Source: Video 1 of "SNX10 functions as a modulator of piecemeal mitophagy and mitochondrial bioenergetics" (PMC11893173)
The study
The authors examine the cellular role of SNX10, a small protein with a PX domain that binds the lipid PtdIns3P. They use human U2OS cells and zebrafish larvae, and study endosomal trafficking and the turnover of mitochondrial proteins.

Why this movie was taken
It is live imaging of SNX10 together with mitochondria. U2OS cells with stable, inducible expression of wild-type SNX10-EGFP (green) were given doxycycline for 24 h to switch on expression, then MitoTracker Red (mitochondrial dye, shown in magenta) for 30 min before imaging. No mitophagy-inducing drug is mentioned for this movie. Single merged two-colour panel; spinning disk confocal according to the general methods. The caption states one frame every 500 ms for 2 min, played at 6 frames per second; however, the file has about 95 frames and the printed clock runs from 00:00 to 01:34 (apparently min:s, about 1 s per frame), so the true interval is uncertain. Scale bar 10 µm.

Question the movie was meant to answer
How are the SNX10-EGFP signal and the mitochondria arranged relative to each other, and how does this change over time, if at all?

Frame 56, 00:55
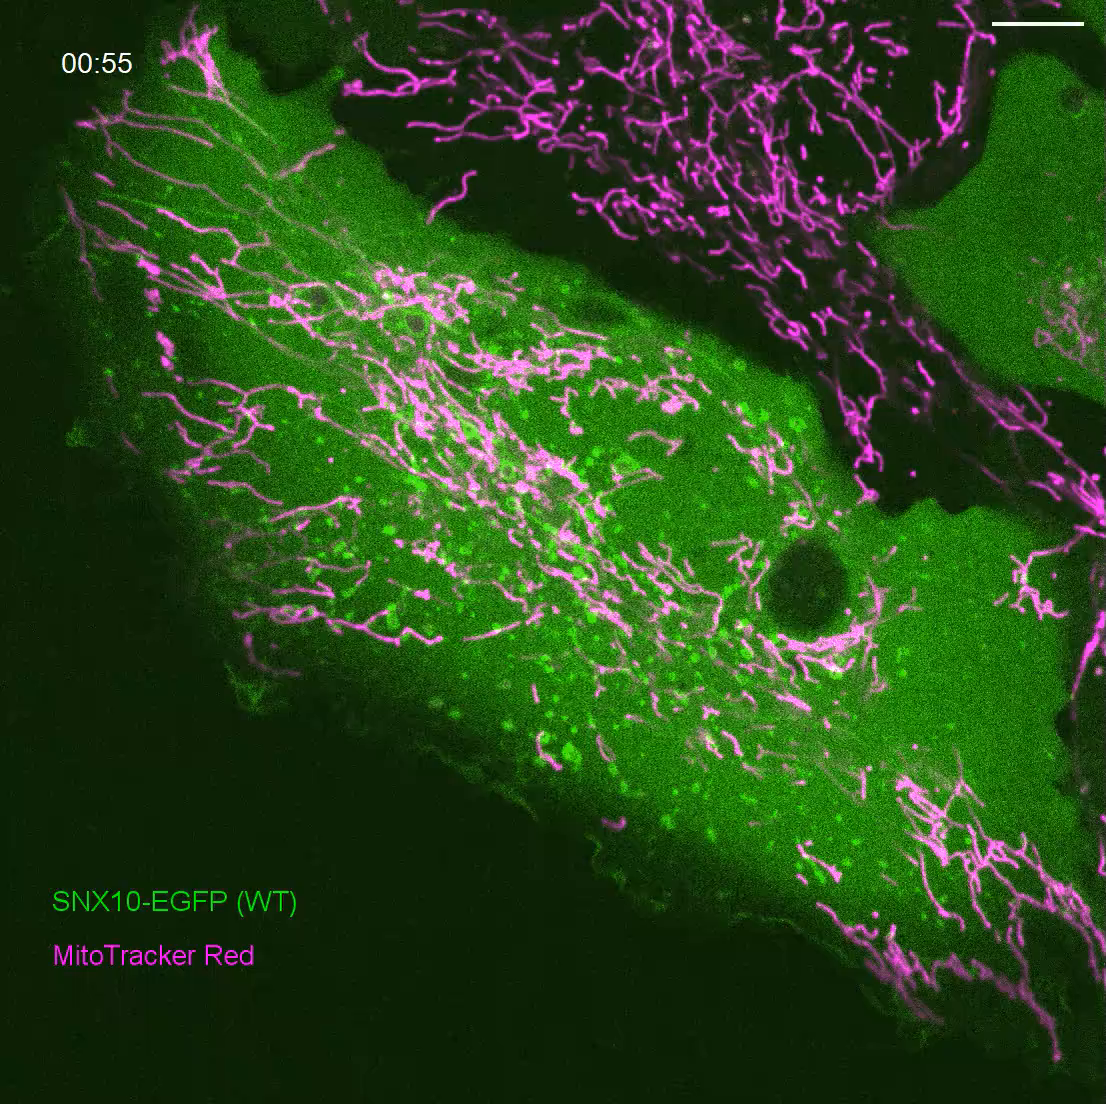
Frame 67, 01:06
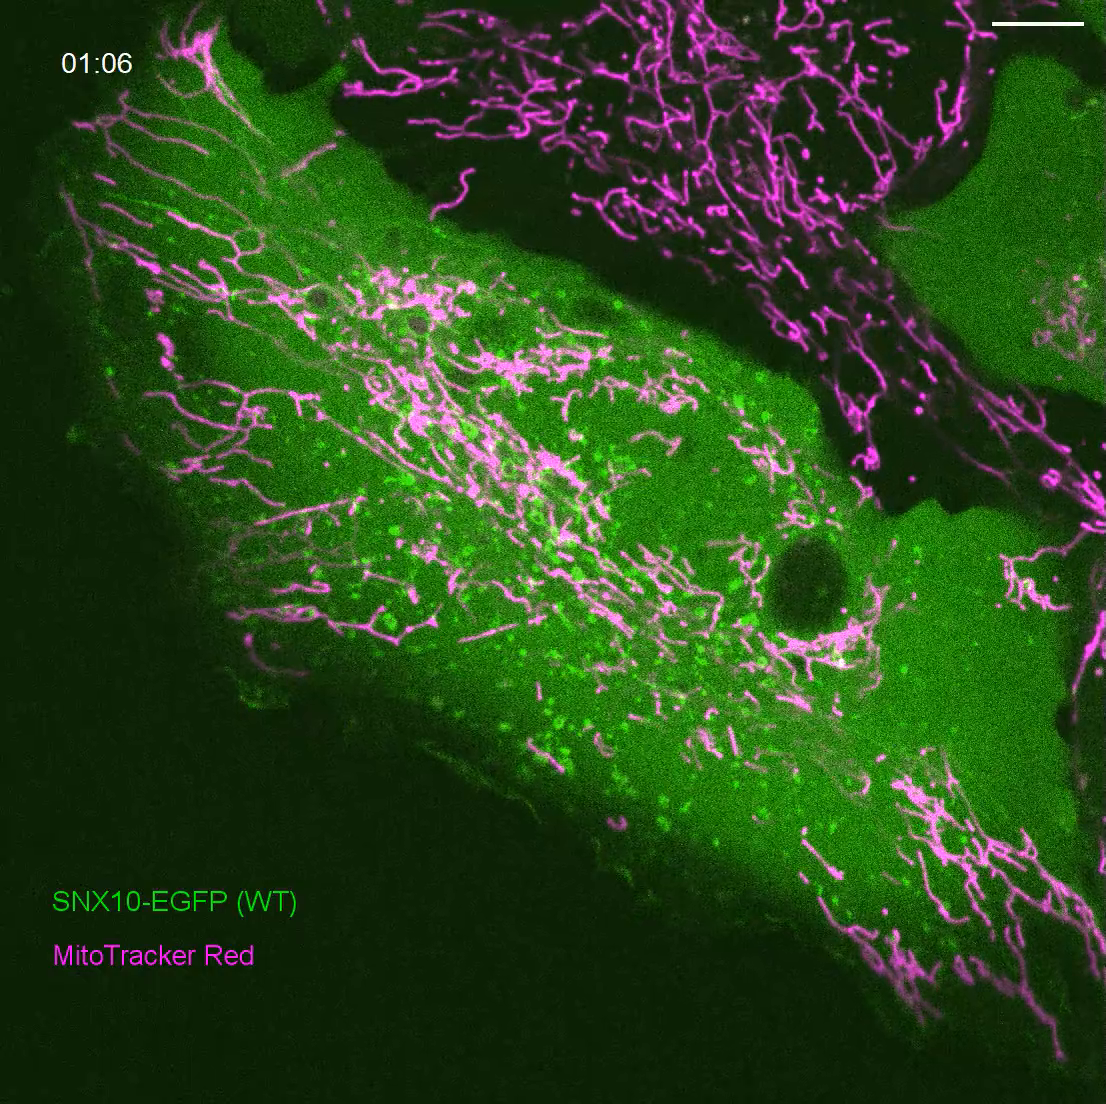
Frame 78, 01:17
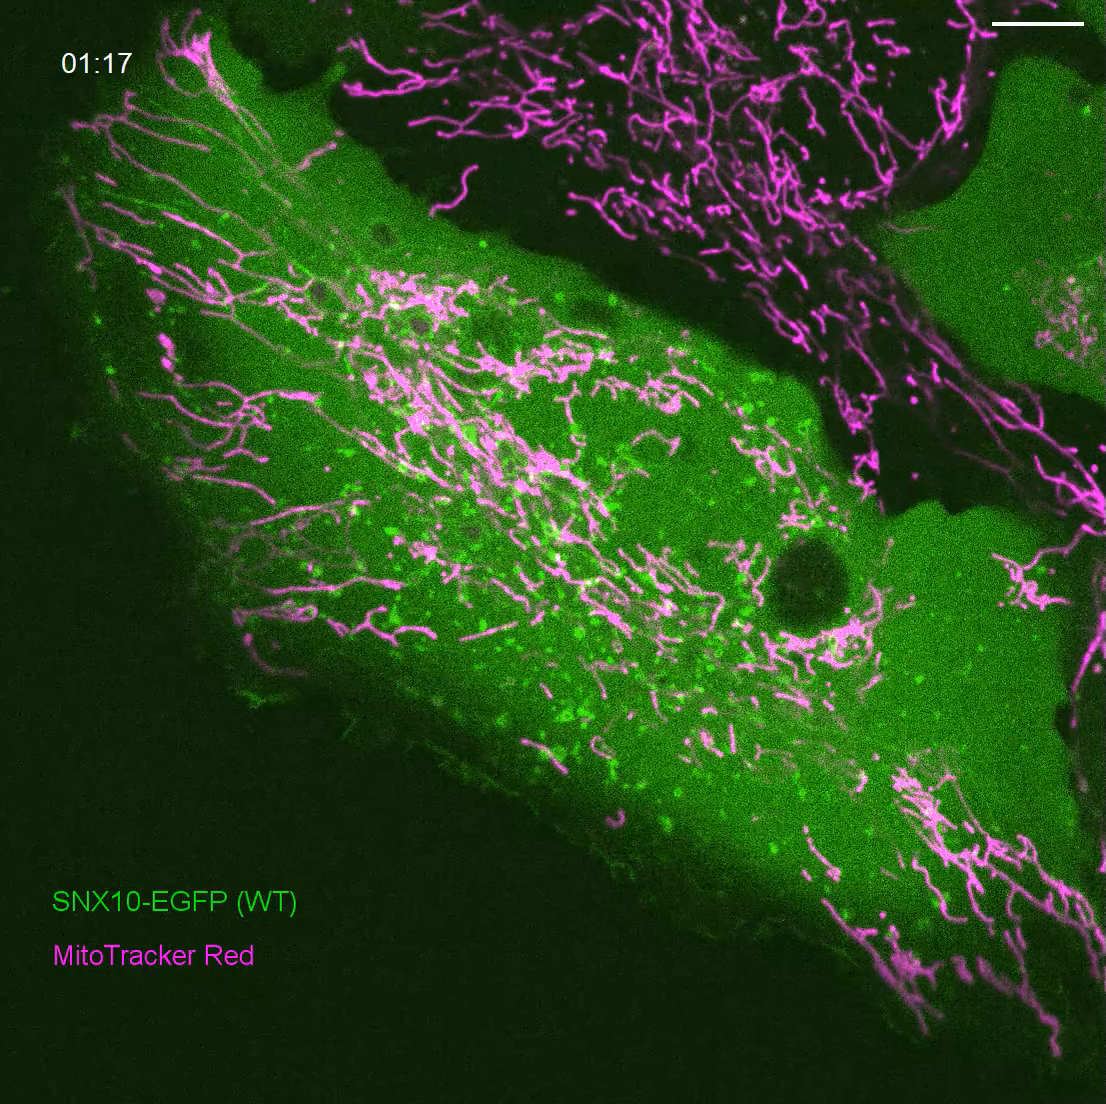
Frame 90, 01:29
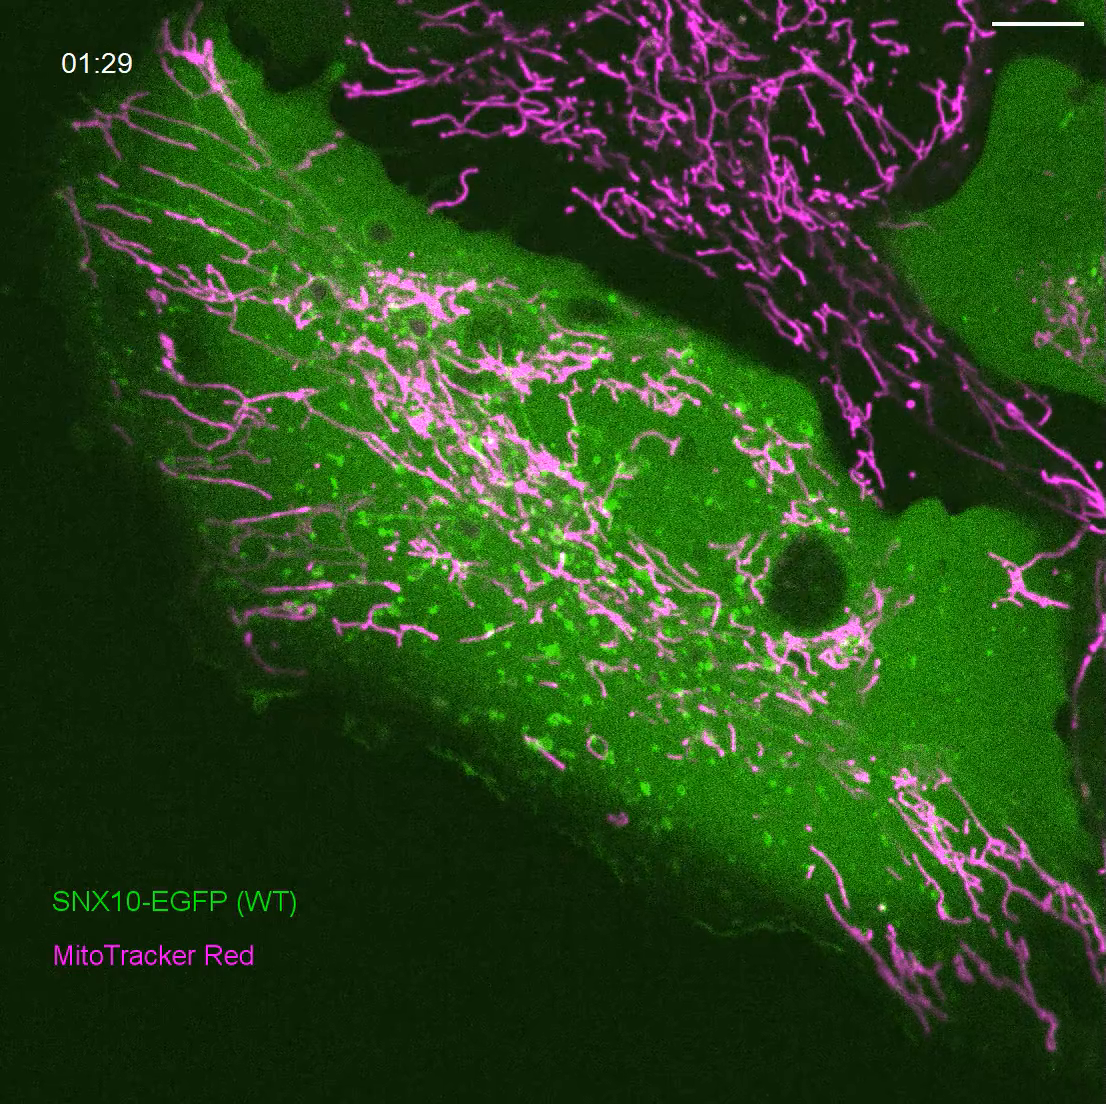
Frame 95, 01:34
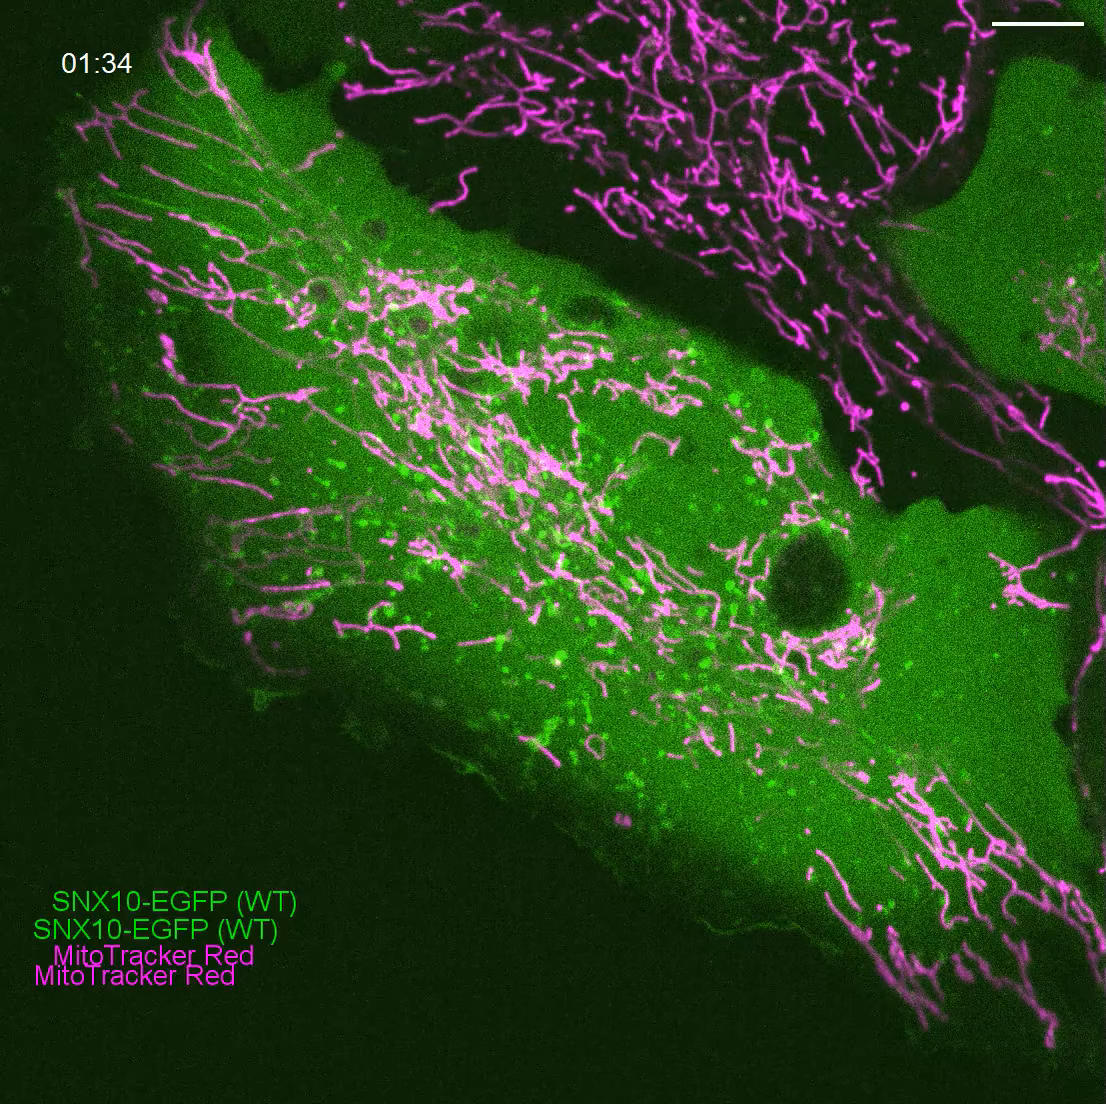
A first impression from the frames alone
SNX10 and MitoTracker share a rod-shaped outline nearly 2 µm long for at least 15 clock seconds. Most contacts here are a vesicle beside a tubule. In this one the two signals coincide along a rod that matches a mitochondrial side branch, from about 01:19 to the end. It could be an SNX10 tubule docked lengthwise, SNX10 recruited to a stretch of mitochondrial membrane, or dye-positive mitochondrial material inside an SNX10 carrier (all inference). Superposition in a crowded band remains possible, but matched shape and persistence make it the best overlap candidate in the movie.

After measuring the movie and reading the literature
Separate SNX10 vesicles beside a mitochondrial branch
The white rod near the end of this movie is best read as one mitochondrial branch lying between two SNX10 vesicles, with dye leaking into the green display adding to the white, although a fainter SNX10 layer on the branch itself cannot be excluded.

SNX10 marks endosomes, and the first reader asked whether one coincides with a rod of mitochondrion. A white rod is there from about frame 78 to the end. This is one event in one cell, from a compressed, merged, single-plane movie. The decisive tests (raw channels, depth, finer resolution) cannot be run, and one that I could run was undecided.

Colour misleads. In the neighbouring cell without SNX10-EGFP, mitochondria still gain about 40 levels of green with MitoTracker brightness, so a modest green object over a mitochondrion turns white.

Shape does not match. In frames 86-95 the branch has one red peak, while corrected green has two, at -0.65 and +0.33 µm near the tip. A synthetic green rod copied from the mitochondrion's own shape, placed on 356 bare segments, was recognised by the same analysis; the real rod fell outside that range in 17 of 17 frames for three measures. A single shared outline is therefore rejected.

That does not prove the branch is bare. Raw green is strongest within 0.25 µm of the axis in 15 of 17 frames. A model with a coat on the branch plus side vesicles fits the centre-to-flank contrast in 12 of 17 frames, against 7 for two vesicles alone, and fits correlation in 17 against 14. Two vesicles alone fit the corrected peak position better, 16 against 6. Registration error of up to about 0.2 µm also weakens the right-hand offset.

History favours separate objects. In frames 70-74 a short mitochondrial fragment lies between separate vesicles. By about frames 77-79 it is upright and meets the tubule below. Fig. 3C, box 1, prints this site: the 40 s inset shows the flanked fragment, and the 60 s inset, apparently after the file ends, shows a plain magenta stub with a vesicle only on its left. If it is the same stub, the right-hand SNX10 left while the mitochondrion stayed. The match, by eye, also suggests about 0.57 s per frame, so the rod was seen for roughly 9 s.

Across the central cell region, vesicles lie near mitochondria no more often than chance (31-34% against 32-35%, 10 frames), so no tether is needed.

I put two vesicles beside a branch at about 75%, a lengthwise tubule at 12% and an added coat at 8%. Contact, tethering and function are untested. SNX10 vesicles near mitochondria are already stated in the source paper, and transferrin endosomes lingering at mitochondria are described in HeLa cells.

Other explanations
1) SNX10 tubule or elongated endosome docked lengthwise on the right side (about 12%). For: right-hand green stretches about 1.5 µm along the branch. Against: it appears as a round vesicle before frame 78.
2) SNX10 coat on the mitochondrial membrane in addition to side vesicles (about 8%). For: the rod-plus-vesicles model fits centre minus flank in 12 of 17 frames and r in 17 of 17. Against: it fits the corrected peak position in only 6 of 17, and the 60 s inset stub carries no visible green.
3) Mitochondrial material inside an SNX10 carrier (about 3%). Against: the rod is continuous with the tubule and no ring encloses it.
4) Bleed-through alone (about 2%). Against: raw green on the rod exceeds the bleed of about 40 levels and bare branches stay pink.
Chance superposition versus tethering is a separate, open question: vesicles lie within 0.35 µm of mitochondria in 31-34%, against 32-35% for shifted masks, in 10 frames of about 220-250 vesicles each, which does not favour attraction.

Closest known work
PMC11893173 (source, opened) is nearest: same cell and site; reports SNX10 vesicles near and along mitochondria. Left as new: only the measurement that this rod is not a single shared outline.
PMC5847334 (opened, passages): transferrin endosomes in HeLa cells stay close to mitochondria for 3-5 min, some followed by fission-like events. Same kind of contact; different marker and cell.
PMC5290275 (opened, passages): mitochondria inside Rab5 endosomes after FCCP. Differs: depolarisation and engulfment, not seen here.

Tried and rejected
First tip detection locked on to a neighbour in frames 82-94, redone in a check. Backward tracking of the right vesicle collapsed on to the left, so co-motion is untested. Registration: most negative green-hole offset 2 px (about 0.2 µm), most positive 0; a 0.2 µm shift is not far from the right vesicle's 0.3 µm offset, so that offset alone is weak, but it could not merge peaks about 0.9 µm apart. No duplicated frames; six-frame steps in frame difference suggest video compression. Figure matching is by eye. My earlier claim that the test excludes SNX10 on the branch was too strong and is narrowed after a check.

